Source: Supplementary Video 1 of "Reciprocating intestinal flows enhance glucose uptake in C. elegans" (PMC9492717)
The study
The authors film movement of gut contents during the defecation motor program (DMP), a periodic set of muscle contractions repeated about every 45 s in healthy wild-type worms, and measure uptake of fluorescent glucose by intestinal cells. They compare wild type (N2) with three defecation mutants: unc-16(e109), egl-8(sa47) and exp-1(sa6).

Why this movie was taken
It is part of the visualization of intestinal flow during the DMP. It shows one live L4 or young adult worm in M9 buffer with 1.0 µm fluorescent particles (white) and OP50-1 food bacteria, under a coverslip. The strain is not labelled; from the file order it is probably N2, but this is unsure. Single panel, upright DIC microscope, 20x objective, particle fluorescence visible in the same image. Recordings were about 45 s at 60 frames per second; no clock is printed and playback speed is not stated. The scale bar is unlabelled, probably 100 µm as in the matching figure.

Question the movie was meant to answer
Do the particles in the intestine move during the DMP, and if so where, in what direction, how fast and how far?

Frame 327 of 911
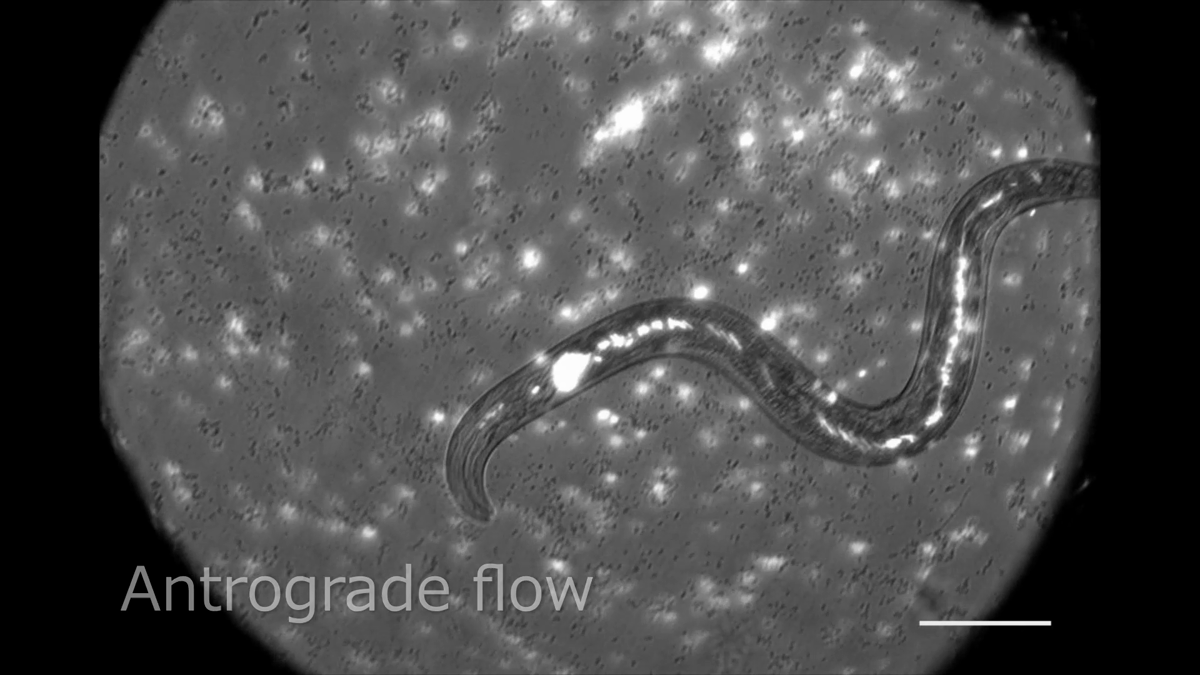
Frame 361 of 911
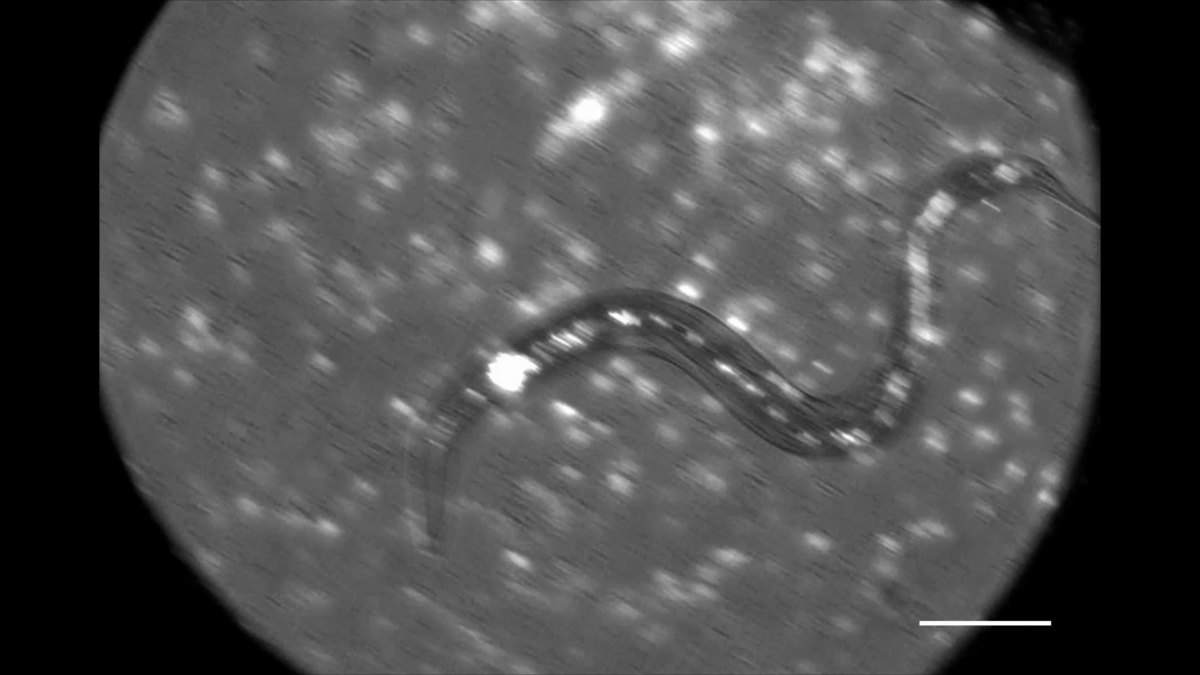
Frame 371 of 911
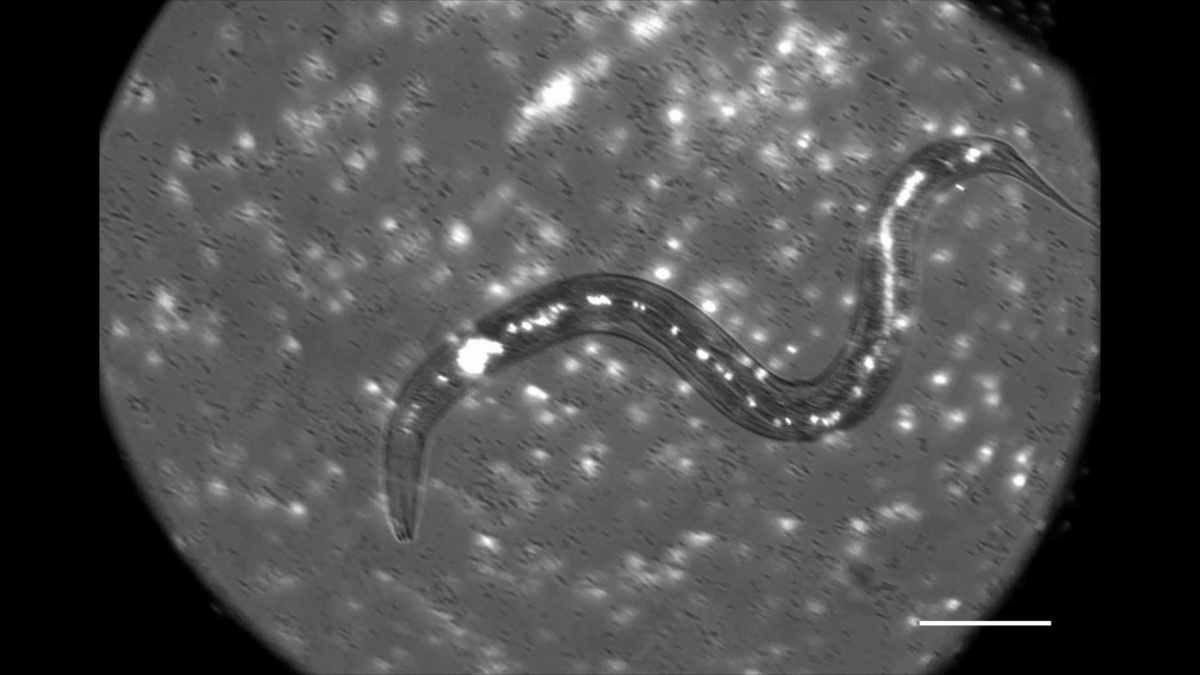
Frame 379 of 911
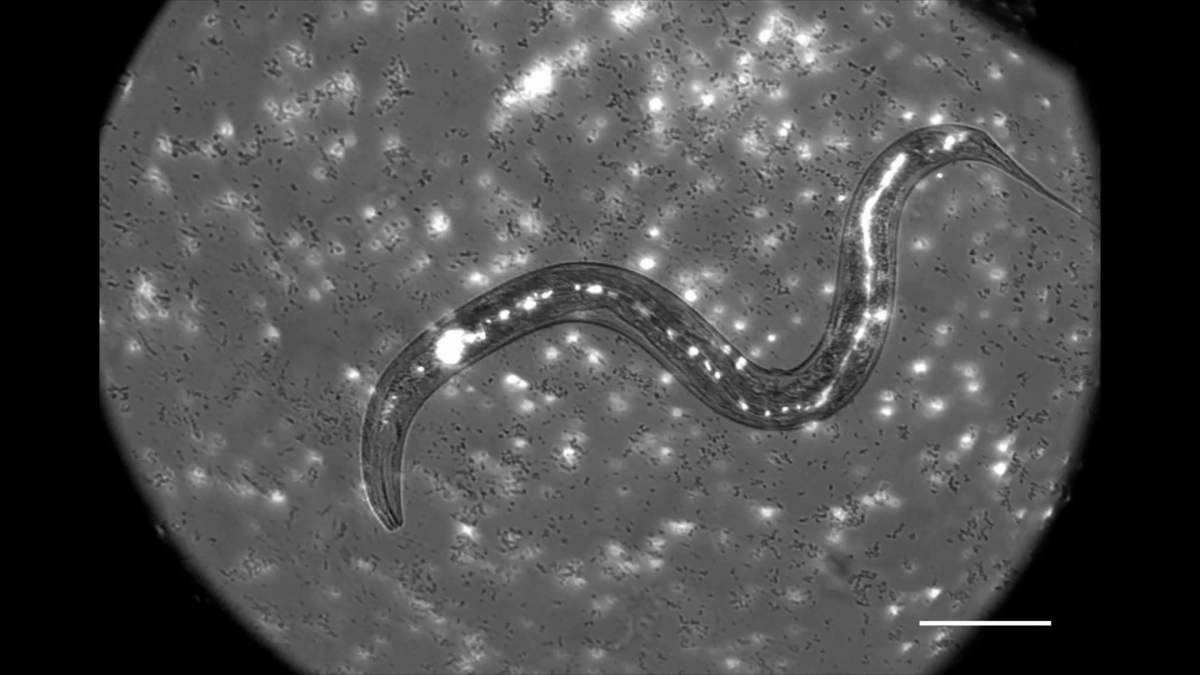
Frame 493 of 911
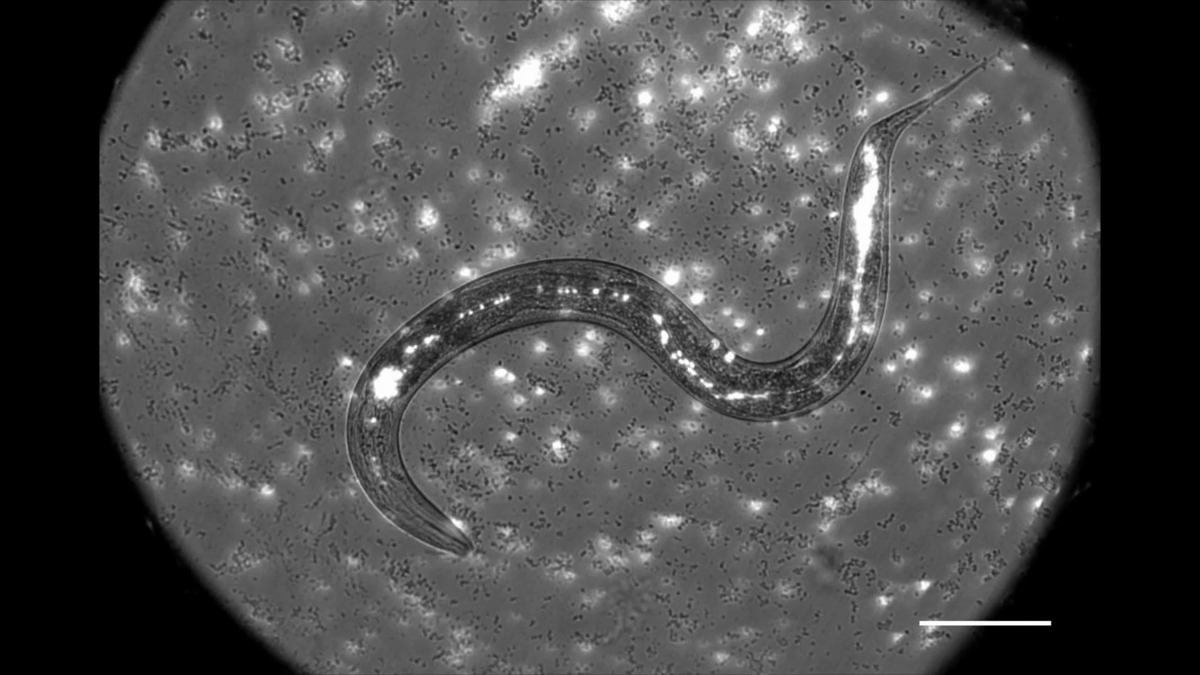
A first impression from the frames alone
Tailward return comes in near-regular pulses. Bead surges begin near frames 300, 380 and 465, with slower stretches between them, so the onsets are about 80-85 frames apart. Passive recoil should only decay. If the slow-motion reading is right, the spacing is a little under half a second, near the range of pharyngeal rhythms and far faster than the defecation clock. Pharyngeal pumping or isthmus peristalsis might gate the flow, or anterior muscle might contract in steps. Three onsets are too few to establish a rhythm, and a pump may deliver too little fluid for displacements of up to about 125 µm.

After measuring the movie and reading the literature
Worm gut backflow comes in half-second surges
In one worm during one defecation cycle, gut contents returned toward the tail in four surges about 0.44 seconds apart; the three surges with hand-read head positions overlapped head bends, but what drives the surges is not known.

During defecation in C. elegans, gut contents are driven headward, then return toward the tail before some are expelled. The first reader saw the return pulse and suspected the pharynx or anterior muscle. What drives it could not be tested here: there is no muscle signal, no perturbation and no second wild-type worm.

The pulses themselves are real in this worm. With the worm straightened by hand-placed midlines, stage motion corrected and tissue motion subtracted, tailward flow peaks four times, at frames 235, 313, 391 and 472. All four recur in three of four body bands; the rearmost band shows two. Each picture is held for three frames and the figure's clock puts expulsion at 4.08 s, so the spacing is about 0.44 s. The flow slows between surges without reversing. Three intervals do not make a rhythm, and autocorrelation is weak. Stage moves overlap three of the four surges, though the first two start with an almost still stage.

The pharynx looks an unlikely driver: beads inside it keep their places, although no dedicated pump detector was run. Steady crawling does not explain the last three surges; the first coincides with a reversal.

Two things vary with the flow. By eye, the three surges with hand-read head positions overlap head flexion, and both stalls between them fall near the straightest head. The front segment of the body shortens with tailward flow (r=0.50) while the segment behind shows no relation.

Several results go against a head-bend cause. At the 391 surge the front segment does not shorten. It also shortens near 345, as flow falls, and near 690 without a surge. The direct head-flow correlation (0.40-0.52) is matched by 14-18% of shifts, and one surge starts before its flexion. I therefore put head-bend gating at about 45%. Stepwise anterior defecation contraction is the main rival.

None of the three other movies, all mutants, shows a clean train.

The source paper reduces the return to one speed and distance per worm and assigns it to anterior contraction; a legend mentions bending-driven flow after defecation. Other work I opened couples defecation to reversals or images gut beads too slowly. The surge structure is what remains new. A decisive test would record head angle, anterior length and flow at 60 fps in many wild-type worms, blocking pumping and head bending separately.

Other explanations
1. Stepwise anterior defecation contraction independent of head bending: about 20%. For: anterior shortening. Against: surges begin about 2.8 s and end about 1.3 s before expulsion, earlier than the usual contraction just before it. Not separable from the preferred reading without muscle imaging.
2. Passive recoil with varying lumen resistance (beads jam and release): about 15%. Explains the return; less easily the stalls seen together along the lumen. Not tested directly.
3. Stage motion, blur or tracking error: about 10%. Overlap with 3 of 4 surges counts for it; the still-stage onsets of the first 2 and the continuous bead tracks count against it.
4. Pharyngeal pumping or isthmus peristalsis: about 5%. Beads inside the pharynx keep their places and none are seen passing; established knowledge puts pumping at about 4-5 Hz. No dedicated pump detector was run, pharynx alignment was poor near 232 and 355-400, and small grinder twitches cannot be excluded.
5. Whole-body undulation or crawl direction: about 5%. Body bends are slow and forward speed is a steady ~90 µm/s through the last 3 of 4 surges; the first coincides with a reversal at about 205-255.

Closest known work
Nearest opened: PMC9492717 (source): same movie, reciprocating flow and a one-line mention of bending-driven flow. Left as new: the four-surge structure of the return and its possible link to head bends.
PMC4657007 (opened, passages): body contractions coupled to reversals and posture, backward motion between the two contractions, matching the reversal at 205-255; no luminal flow in the passages returned.
PMC8304684 (opened, passages): gut beads move back and forth in confined worms, 250 ms frames, 71 s cycle; too slow to resolve 0.44 s surges.
PMC8301399, PMC8270937, PMC10978802 (not opened, abstract openings only): body or head motion and cerebrospinal fluid flow; worm internal pressure. Analogies only.
Seven searches of titles and abstracts found no paper on sub-second gut surges tied to head bends.

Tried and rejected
Automatic body segmentation failed. The automatic head-tip tracker drifted more than 70 px; its correlations (h r=0.37 over 149-636 with null 16%, 0.03 over 260-515; h2 -0.10 and 0.35) were discarded. Velocity difference as a length measure was replaced by arc length because bending adds a term. Midgut strain (300-500 px) gave r=0.27, null 13%; posterior strain none. Apparent backflow near 358 came from anchor error. Could not be run: a second N2 movie, muscle calcium, perturbation, a dedicated pump detector, and opening Fig. 1 (no calls left).

